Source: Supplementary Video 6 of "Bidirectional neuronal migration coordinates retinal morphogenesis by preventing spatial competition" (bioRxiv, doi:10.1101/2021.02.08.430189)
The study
The authors image living zebrafish embryos, human fetal tissue and human retinal organoids to ask how newly born photoreceptors (PRs) behave in a retina that is still growing, and which parts of the cytoskeleton are involved.

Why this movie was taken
It looks at myosin in an emerging PR of a living, anaesthetised zebrafish embryo with no drug treatment mentioned. DNA constructs driven by the ath5 promoter label scattered cells: GFP-CAAX (magenta) shows the membranes of early neurogenic progenitors and cells arising from them; MRLC2-mKate2, a tagged myosin light chain, is shown in a colour scale from dark/blue (min) through green to yellow/white (max). A yellow dot marks the PR being followed; white arrowheads are the authors' pointers to myosin signal. Single panel after a title card. Live zebrafish imaging of this kind was by light-sheet, one stack every 5 min at 28.5 °C. Clock in hours:minutes; scale bar 5 µm. Embryo age and image orientation are not stated for this movie.

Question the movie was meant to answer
Where is myosin within the PR over time, and does its distribution change as the cell's position changes?

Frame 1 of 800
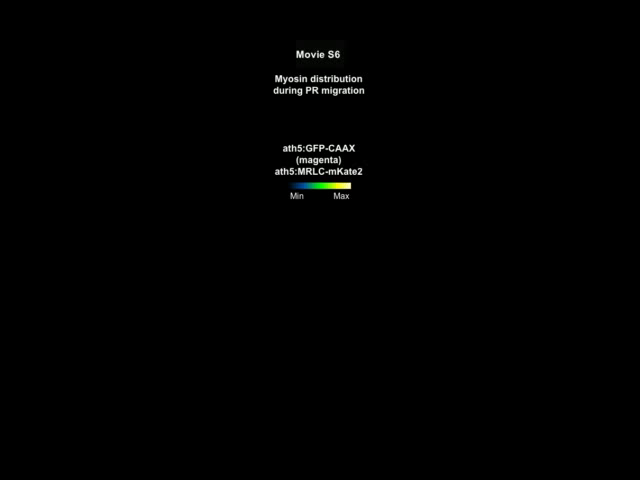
The retina at this stage is a pseudostratified neuroepithelium: elongated cells span from the apical surface, against the pigment epithelium, to the basal side facing the lens, with nuclei at different depths. Known from other work, progenitors round up and divide at the apical surface, and some ath5-expressing divisions yield photoreceptor precursors. Mature photoreceptors form the most apical neuronal layer, so a newborn one could seemingly stay where it is born. The title, however, speaks of photoreceptor migration, so the cell body presumably leaves and must later reach its final layer while neighbouring progenitors still need apical space to divide.

Moving a large nucleus through such crowded tissue takes force. Non-muscle myosin II could supply it by contracting actin, for instance squeezing from behind the nucleus or pulling from ahead; microtubule-based transport or passive displacement by neighbours are alternatives. GFP-CAAX will outline the cell, while MRLC-mKate2 will show where myosin accumulates. The tag reports location, not phosphorylation or force, so enrichment behind a moving cell body would support contractile pushing without proving it.

No cell is visible yet, only the title card and intensity scale, so the photoreceptor's starting position and myosin distribution remain unknown.

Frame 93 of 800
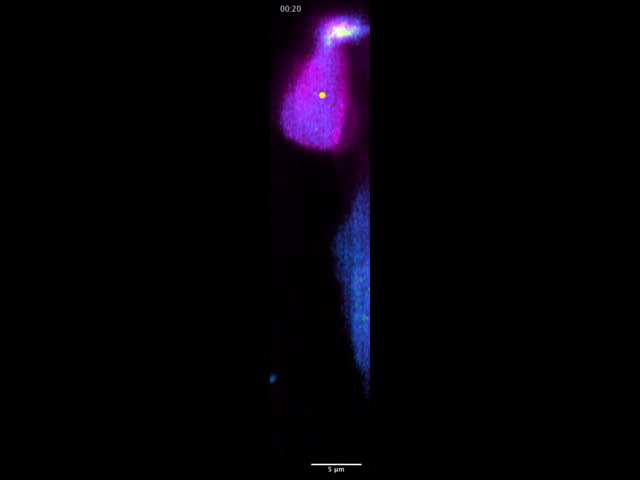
The photoreceptor has just left division and is starting to move its cell body away from the apical surface, leaving a narrow attachment behind. At 00:00 the cell is rounded, with paired MRLC foci on opposite flanks, as expected for a cytokinetic ring in cross-section; a third MRLC patch already marks the apical shoulder beside it. By 00:10 most myosin lies in one patch near the presumed apical side, brightest at 00:15, and by 00:20 it caps a neck above a pear-shaped body. Between 00:10 and 00:20 the marked body shifts about 3 µm basally while the apical end stays in place, so the cell is stretching, not simply drifting with the tissue.

Myosin is therefore concentrated behind the moving body, with no obvious enrichment at its basal front. Contraction there could narrow the neck and help push the body down, but the signal could equally be the collapsing ring, which in neuroepithelia often closes apically, or junctional actomyosin anchoring the cell; the shoulder patch present from the start favours some contribution from the attachment. Microtubule-based transport also remains possible. The sister cell cannot be identified.

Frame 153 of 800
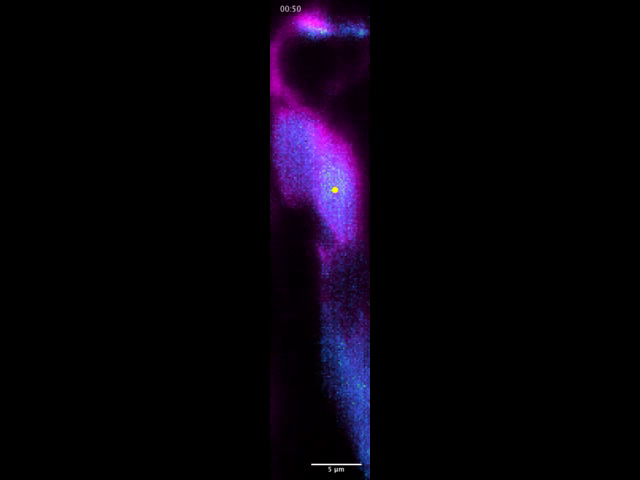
The photoreceptor has moved its cell body deep into the epithelium while staying attached apically. The marked body travels about 11 µm basally by 00:40, then slips back about 1.5 µm and stalls through 00:50. Meanwhile the neck thins into an apical process, which bows around a dark, rounded space; an unlabelled progenitor rounding up there for division would fit, but cannot be identified. Two labelled bodies are distinguishable from 00:40; the second could be the sister.

MRLC remains at the apical end, fading to roughly a third of its 00:20 level, and does not follow the body. Only diffuse signal fills the body, with no sustained enrichment immediately behind or ahead of it. This weakens my earlier suggestion of myosin squeezing from behind: the patch fits an apical attachment, perhaps with cytokinetic remnants, better. Microtubules are a plausible alternative, since in zebrafish retinal ganglion cells an apically stabilised microtubule cytoskeleton supports basal translocation (PMC5767219), but they are unlabelled here, and crowding could also contribute.

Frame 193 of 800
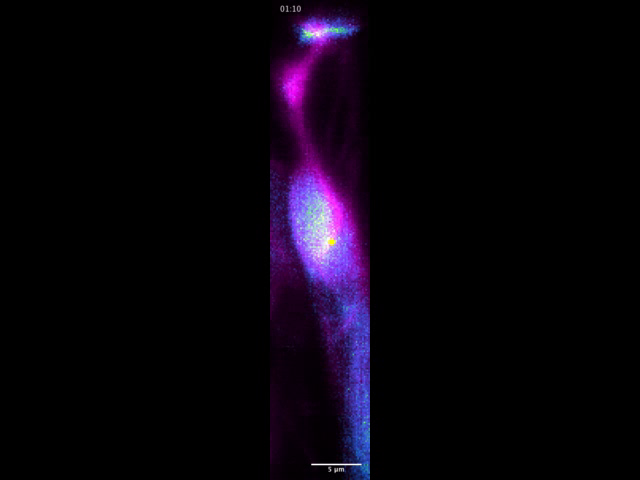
The photoreceptor resumes its basal movement, so the earlier stall was a pause and not arrival. The marked body ends about 5 µm deeper than at 00:50, but in steps: it advances, slips back by about 1 µm at 01:00, then descends again through 01:10. The apical end holds its place, and the process lengthens and narrows above the bodies, with a membrane-rich swelling partway along. That swelling could be folded or trafficked membrane, or cytoplasm displaced by a neighbour.

MRLC recovers at the apical attachment, flaring at 01:05 and easing by 01:10, while the thin process directly behind the body stays almost free of it. This adds to the case for apical myosin serving the attachment and not squeezing the body along. Signal also rises within the body, but the two labelled bodies increasingly overlap, so summed cytoplasmic signal could explain this; no distinct rear cap forms. Microtubule-based movement remains plausible but untested here.

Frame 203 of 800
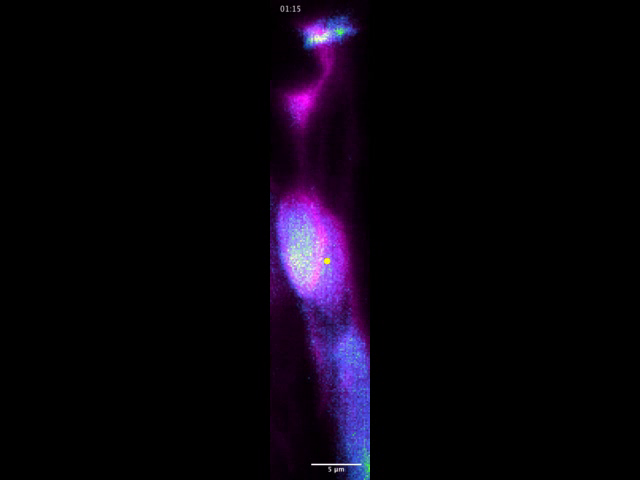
The photoreceptor's cell body keeps moving basally, about 2 µm in five minutes, while its apical end stays anchored. The process behind the body thins until GFP-CAAX barely traces it. The swelling also shifts basally and becomes wedge-shaped beneath a kinked upper segment, so the process is probably being stretched and pushed aside by neighbours, though part of it may simply lie out of focus.

The two labelled bodies now lie side by side, with a membrane boundary between them. The stronger diffuse MRLC belongs to the unmarked neighbour, so the rise I noted at 01:10 should not be read as myosin building up in the followed photoreceptor. That cell has weak, even signal, and its rounded rear has no cap.

MRLC remains concentrated at the apical attachment, brightening in places. Its separation from the moving body still favours anchorage over rear squeezing, although weak cortical contraction could escape detection.

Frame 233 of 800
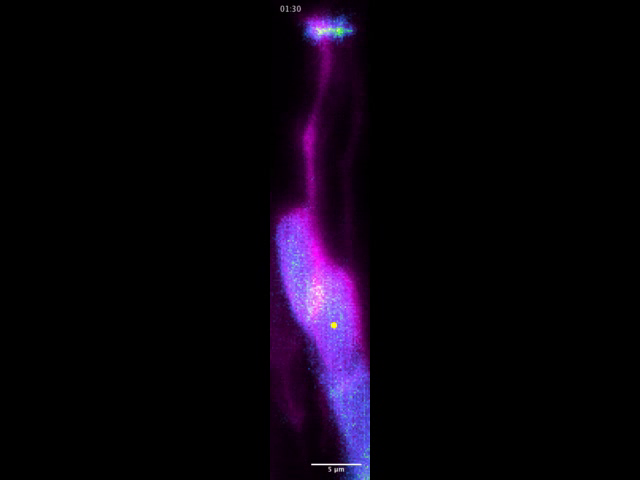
The photoreceptor keeps translocating basally and now slides past its labelled neighbour. Its body descends about 6.6 µm in 15 minutes, with no pause or slip-back, while the neighbour's upper end drops only about 1 µm. Movement of the whole tissue would carry both cells together, so this looks like cell-specific transport, though crowding could still assist.

The apical process straightens as its swelling moves basally and flattens into it. The process is probably taking up slack under tension while membrane or cytoplasm redistributes along it. Its lower part is distinct again, so the earlier near-disappearance was at least partly focus or membrane distribution, not only progressive thinning.

MRLC stays in a flattened plate at the apical attachment. The photoreceptor's rear shows a GFP-CAAX-rich edge but no myosin cap, even during this sustained run; the bright spot beside the body lies where the two cells overlap. This further weakens rear squeezing and leaves microtubule-based transport plausible, but untested.

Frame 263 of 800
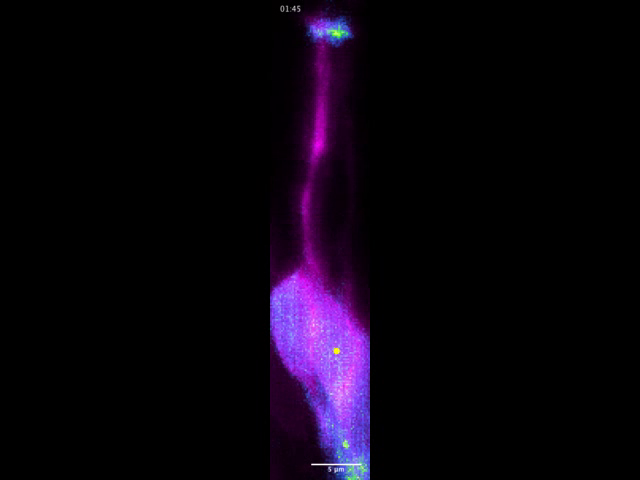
The photoreceptor slows while its labelled neighbour catches up. The marked body descends only about 2.5 µm in 15 minutes, roughly half of it in the last five. The neighbour's upper end drops about 6 µm, mostly in that same final step, after tapering toward the process at 01:40. Their alternating lead still argues for individual movement, although the shared last step may include coupling or tissue drift. The taper also means the visible process could include the neighbour's own apical attachment, so I was too confident in assigning it wholly to the photoreceptor.

MRLC stays in the apical plate, and neither body has a rear cap. A small MRLC focus does appear basal to the marked body from 01:35 and descends with it, keeping about 9 µm ahead. It could be myosin in the photoreceptor's basal process, an aggregate, or part of the brighter underlying cell. Such an isolated spot is weak evidence for pulling from the front, but front enrichment now deserves watching.

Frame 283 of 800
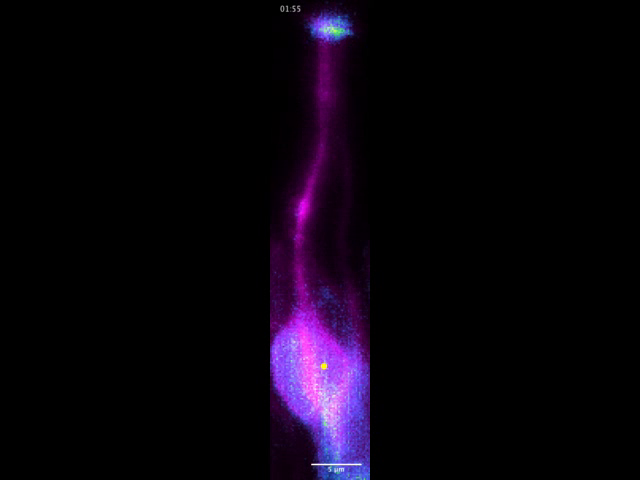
The photoreceptor's basal descent is slowing further: its marked body advances only about 1.5 µm in ten minutes while shifting sideways. The labelled neighbour descends about 4 µm and now overlaps it almost completely, so the two still move unevenly, though crowding may contribute to the sideways shift. The bright apical process now tapers into the overlapping bodies, and a much fainter strand runs beside it, so which process belongs to the marked cell is even less certain.

Membrane redistributes along the bright process. At 01:50 an irregular swelling with a short side bulge sits below the earlier one; by 01:55 only a smoother, lower swelling remains. Basal movement of membrane or cytoplasm is likely, but local bunching and unfolding could look the same.

MRLC remains in the apical plate, with no rear cap. The isolated basal focus does not persist: brief streaks near the overlapping fronts at 01:50 give way to diffuse signal, weakening the case for sustained myosin pulling from ahead.

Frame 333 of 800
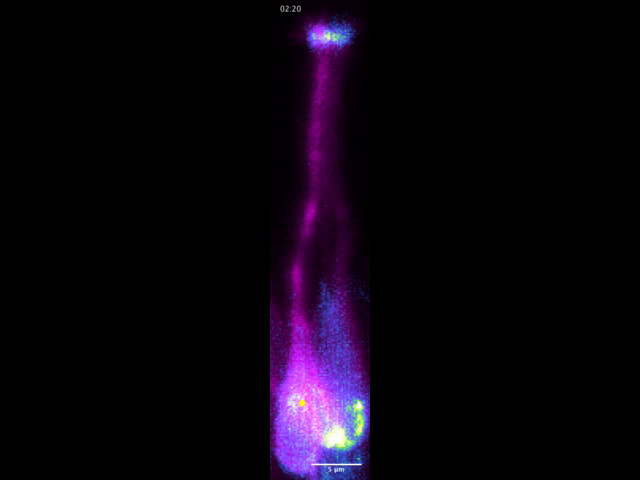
The photoreceptor almost stops for 20 minutes, then advances again: its marked position changes by less than 1 µm through 02:15, then drops about 3 µm by 02:20. Its basal edge moves less in that last step, so part of the jump may be a shape change or marker placement. The bright process straightens as its kink slides basally, briefly sprouting a side spur at 02:10, which suggests slack being taken up.

The new feature is strong MRLC on the basal side of the overlapping bodies from 02:00. It brightens during the near-stall, with separate foci further basally, and by 02:20 a bright patch continues into a curved arc beside the marked body. The arc probably follows the cortex of an adjacent cell, though a contribution from the photoreceptor's front cannot be excluded while the bodies overlap.

The marked body still lacks a rear cap and the apical plate persists, so apical anchorage remains the steadiest myosin pattern; front pulling is possible again but unproven.

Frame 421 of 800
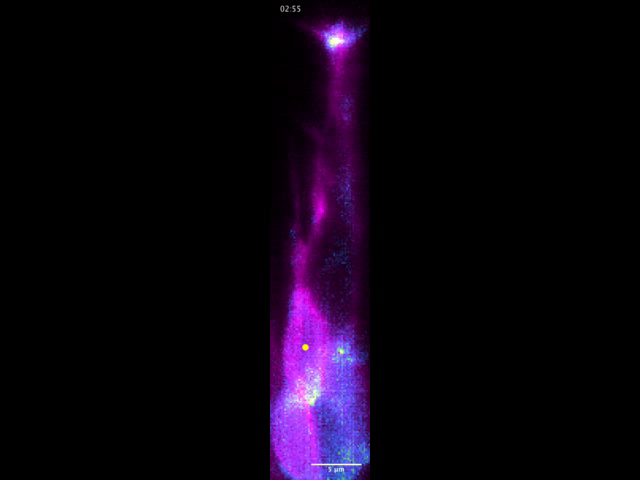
The photoreceptor reverses direction and starts back toward the apical surface, so its basal trip was not a one-way move to a final layer. After its deepest point at 02:25, the marked body rises about 1.5 µm by 02:35, then about 5 µm by 02:45, and holds there. The labelled neighbour stays deep and separates from it, which argues against whole-tissue drift.

MRLC now concentrates at the basal side of the marked body, which has become its rear. The arrowed patch at 02:30 precedes the fast rise; afterwards, signal sits just beneath the body at 02:50 and 02:55. This timing fits actomyosin pushing from behind, unlike the descent, though contact with the neighbour blurs ownership. I framed the earlier basal signal as possible front pulling; part of it may instead have been preparation for this return.

The apical process kinks and shows separate strands as the distance shortens, probably slackening, while the MRLC-rich attachment persists and becomes more compact.

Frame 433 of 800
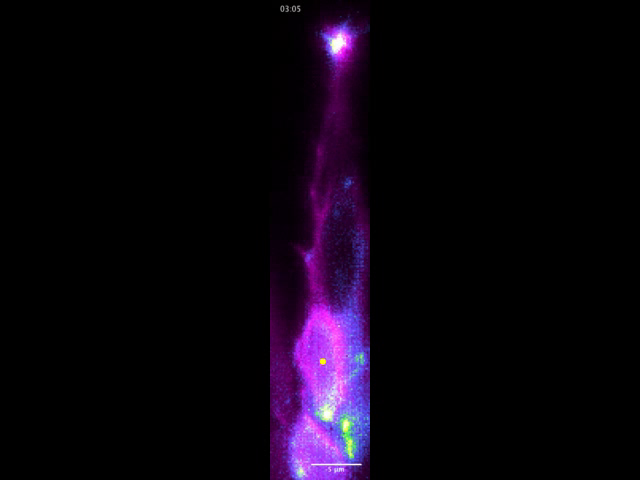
The photoreceptor's return stalls. Its marked body slips about 1.3 µm basally by 03:00, then holds through 03:05. Its apical edge drops by a similar amount, so the body has moved, not just the marker. The labelled neighbour below also sits slightly deeper at first, so some tissue drift may contribute.

Myosin persists at the rear. MRLC spreads diffusely through the basal part of the body at 03:00, then condenses by 03:05 into a bright focus at its tapered basal tip. This could be the cortex regaining contraction after slipping, but the focus gains no apical ground yet, so myosin enrichment alone does not guarantee forward movement. The tip is pulling clear of the neighbour, which makes ownership by the photoreceptor more likely than before.

An adjacent MRLC-rich cell extends about 2–3 µm apically alongside and forms its own basal streak by 03:05, so not all myosin here belongs to the photoreceptor. Meanwhile the process swelling disperses and the apical attachment stays MRLC-rich, narrowing further.

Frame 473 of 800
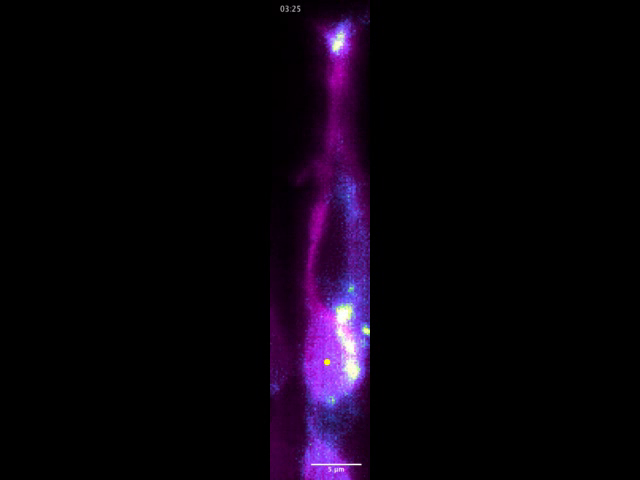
The photoreceptor still makes no net apical progress: its marked position stays within about 0.6 µm for 20 minutes while its body changes shape. Its tapered base flattens and rises about 2 µm by 03:15, giving a triangular body, then tapers again. The rear may be retracting without moving the whole body. The deep neighbour remains basal and its upper end drops by 03:25, widening the gap, so the two cells are now clearly uncoupled.

Rear myosin is transient. The basal focus gives way to a bright basal-corner patch at 03:10, then only a weak rim of MRLC along the base at 03:15. From 03:20 strong MRLC lines the photoreceptor's flank, reaching its apical shoulder by 03:25, with only a small spot at the base. This band may belong to the adjacent MRLC-rich cell, whose basal signal clears as it probably moves apically past; lateral cortex of the photoreceptor is the alternative.

The apical attachment stays MRLC-rich, while the process bows around a dark space, probably another cell.

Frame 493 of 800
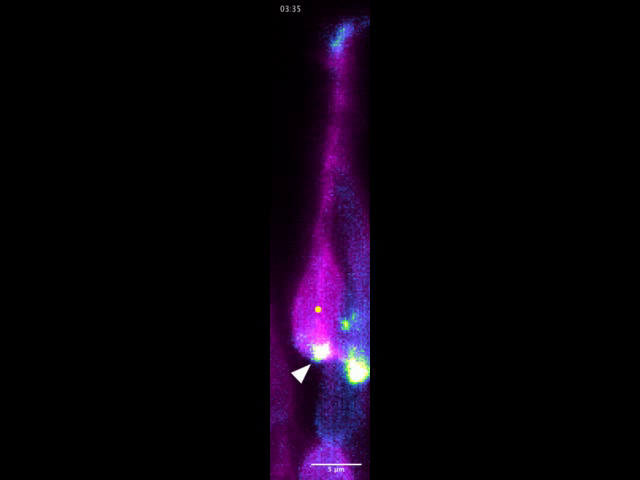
The photoreceptor resumes its apical return, and myosin gathers at its rear just before it moves. At 03:30 MRLC forms a curved rim along the basal cortex while the body has risen less than 1 µm. By 03:35 this rim has condensed into a compact basal focus, arrowed, and the body has jumped about 4.7 µm, its base rising nearly 4 µm. The deep neighbour barely moves, so tissue drift cannot explain this. The body becomes teardrop-shaped, broad at the rear and tapering into a straighter process, as expected if rear contraction drives contents apically.

The sequence repeats the pattern before the 02:45 rise and strengthens the case for actomyosin pushing from behind, though it remains correlative. At 03:30 the basal rim runs without a break into the lower part of the flank band, so some of that band may be the photoreceptor's own cortex. By 03:35 a separate bright patch stays behind, near its original depth, with a short membrane bridge to the photoreceptor's base; it could be a trailing part of this cell or the adjacent one. My suggestion that the adjacent cell was moving apically past now looks doubtful.

MRLC dims at the apical attachment, offering no sign of stronger pulling from ahead.

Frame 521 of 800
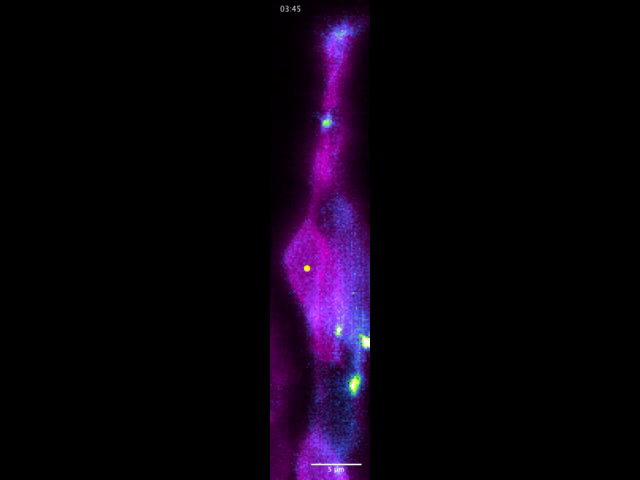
The photoreceptor keeps returning apically by shifting its bulk forward while its rear trails. The marked position rises about 1.8 µm by 03:40 and 2.4 µm more by 03:45, yet the basal edge hardly moves, so the teardrop becomes a long body, widest near its front. Contents are probably flowing apically ahead of a narrowing tail. The deep neighbour's upper end extends slightly apically in the last step, so minor drift may contribute.

The rear MRLC focus collapses by 03:40 to faint basal signal with a small spot, and the base is nearly clear by 03:45. Forward movement therefore outlasts the focus: contraction may act as a pulse that then relaxes, or crowding and elastic recoil may carry the body on. A GFP-CAAX strand still links its base to the deeper bright patch at 03:40 and is gone by 03:45, so ownership of that patch stays open.

A single MRLC focus appears in the apical process at 03:45, near a membrane swelling; one time point cannot establish pulling from ahead. The apical attachment stays diffuse and weak.

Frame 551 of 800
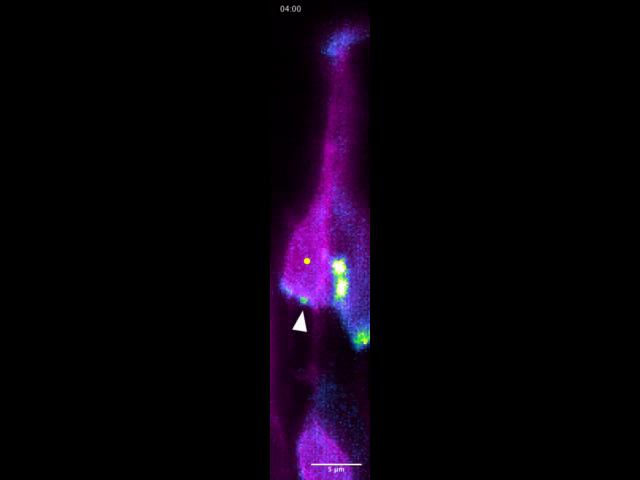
The photoreceptor now brings up its rear, completing the half-step left at 03:45. Its trailing tail retracts through 03:55 and then faster, so the basal edge rises about 5 µm in 15 minutes. The marked position first slips back about 0.8 µm, then gains 1.5 µm by 04:00. The long body thus shortens into a compact, flat-based wedge, while the deep neighbour stays basal.

Myosin rebuilds at that rear: MRLC is diffuse at the base by 03:55, then forms a thin cortical rim with a small arrowed focus at 04:00. Repeated recruitment fits pulses of contraction, although elastic recoil could also retract the tail.

The MRLC focus in the process appears to move basally and dim before disappearing, more like a travelling aggregate than stable pulling machinery. The apical attachment brightens briefly, then fades. The bright paired foci flank the adjacent MRLC-rich cell, whose base also rises in the last step, so local coupling may help. A faint strand below the photoreceptor could be its basal process or the deep neighbour's apical one.

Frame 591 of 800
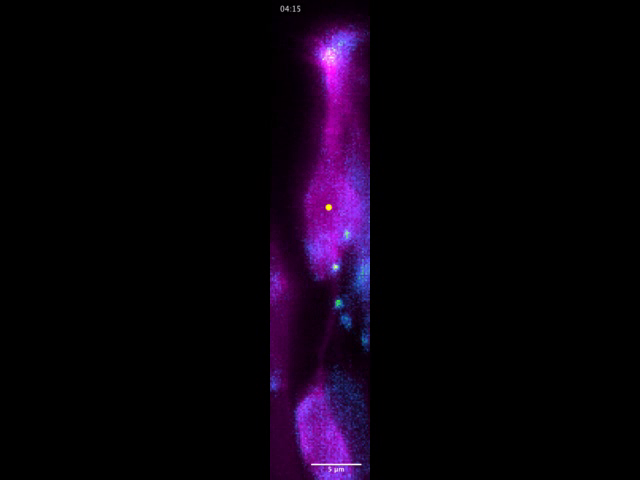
The photoreceptor now travels apically in a steady run, its marked position rising about 5.5 µm in 15 minutes with no stall or slip-back. Its base follows by about 3 µm through 04:10, then stops while the front advances, so the wedge lengthens again into a spindle.

Rear myosin accompanies most of this run: MRLC is diffuse in the basal tip at 04:05, fills a broad basal rim with a small focus at 04:10, then weakens to a patchy rear with one edge spot by 04:15. This fits repeated rear contraction, with movement outlasting the peak. The row of MRLC foci below may be debris or adjacent-cell material.

The adjacent MRLC-rich cell loses its paired foci and also extends apically, so coupling or crowding may help. The faint strand now joins the deep neighbour's apical tip, favouring its apical process, though the photoreceptor's basal process is not excluded.

At 04:15 GFP-CAAX and MRLC both brighten at the apical attachment, perhaps because membrane gathers as the process shortens; late apical pulling is possible but comes after most of the run.

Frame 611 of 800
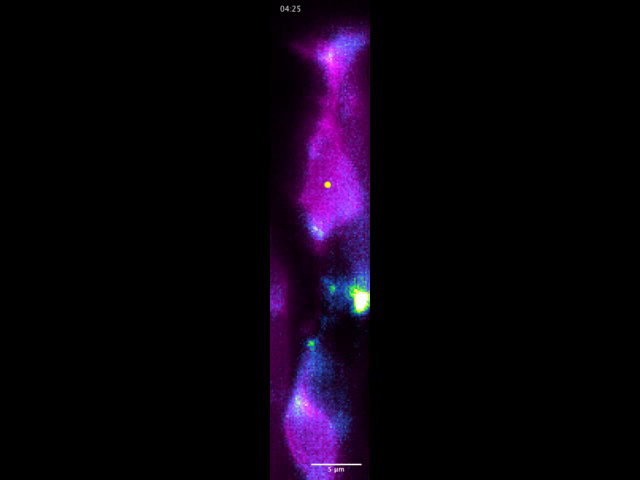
The photoreceptor continues its apical return by moving its rear first and its bulk second. By 04:20 its base has risen about 2 µm while the marked position stays put, and the spindle becomes a broad body with a brief lateral protrusion. By 04:25 the marked position rises about 2.5 µm and the base much less, leaving a shorter process ahead and a tapered rear.

MRLC at that rear is only diffuse during the retraction, then gathers into a small focus at the basal tip by 04:25. Rear contraction remains plausible, but here the focus accompanies the forward shift and does not clearly precede it. GFP-CAAX and MRLC dim at the apical attachment as the body advances, giving little support for increasing apical pull.

A thin membrane strand trails from the photoreceptor's base at 04:20 and leaves only a faint stub at 04:25. This revives its basal process as a source of the strand, now retracting or out of focus. The intense MRLC patch lies several micrometres below, so it probably belongs to the adjacent cell, and MRLC also collects at the deep neighbour's apical shoulder.

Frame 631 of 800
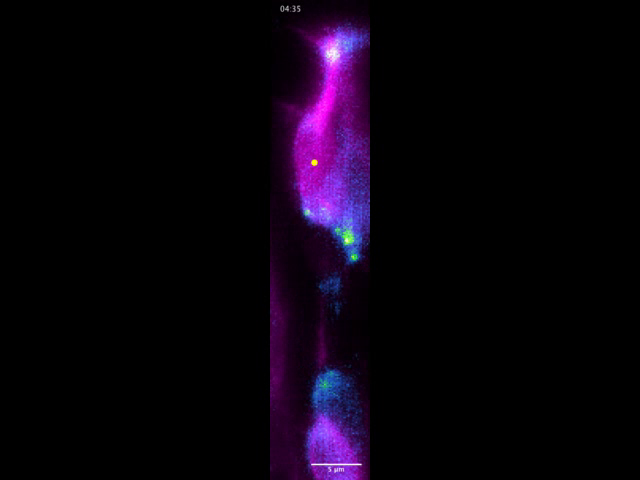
The photoreceptor continues its apical return, advancing about 1.3 µm by 04:30 and 0.8 µm by 04:35, with its base rising by a similar total. The deep neighbour's membrane-rich shoulder sinks instead, so shared tissue drift is unlikely. The body narrows and shifts sideways, and GFP-CAAX intensifies in the shortening process, probably as membrane bunches there.

Rear MRLC relaxes from a focus to a faint rim at 04:30, then rebuilds as a broader basal rim with a corner spot. Movement again continues through weak myosin, consistent with pulses. MRLC also brightens at the apical attachment, so some pull from ahead is possible, although membrane signal rises there too.

The adjacent MRLC-rich cell's basal patch rises roughly 5–6 µm, mostly in the last step, and now abuts the photoreceptor's base. This revives apical movement of that cell, which I had doubted; its crowding could explain the sideways shift, and contact makes ownership of the basal myosin less certain. The faint strand still meets the deep neighbour's MRLC-rich apical end, favouring its apical process.

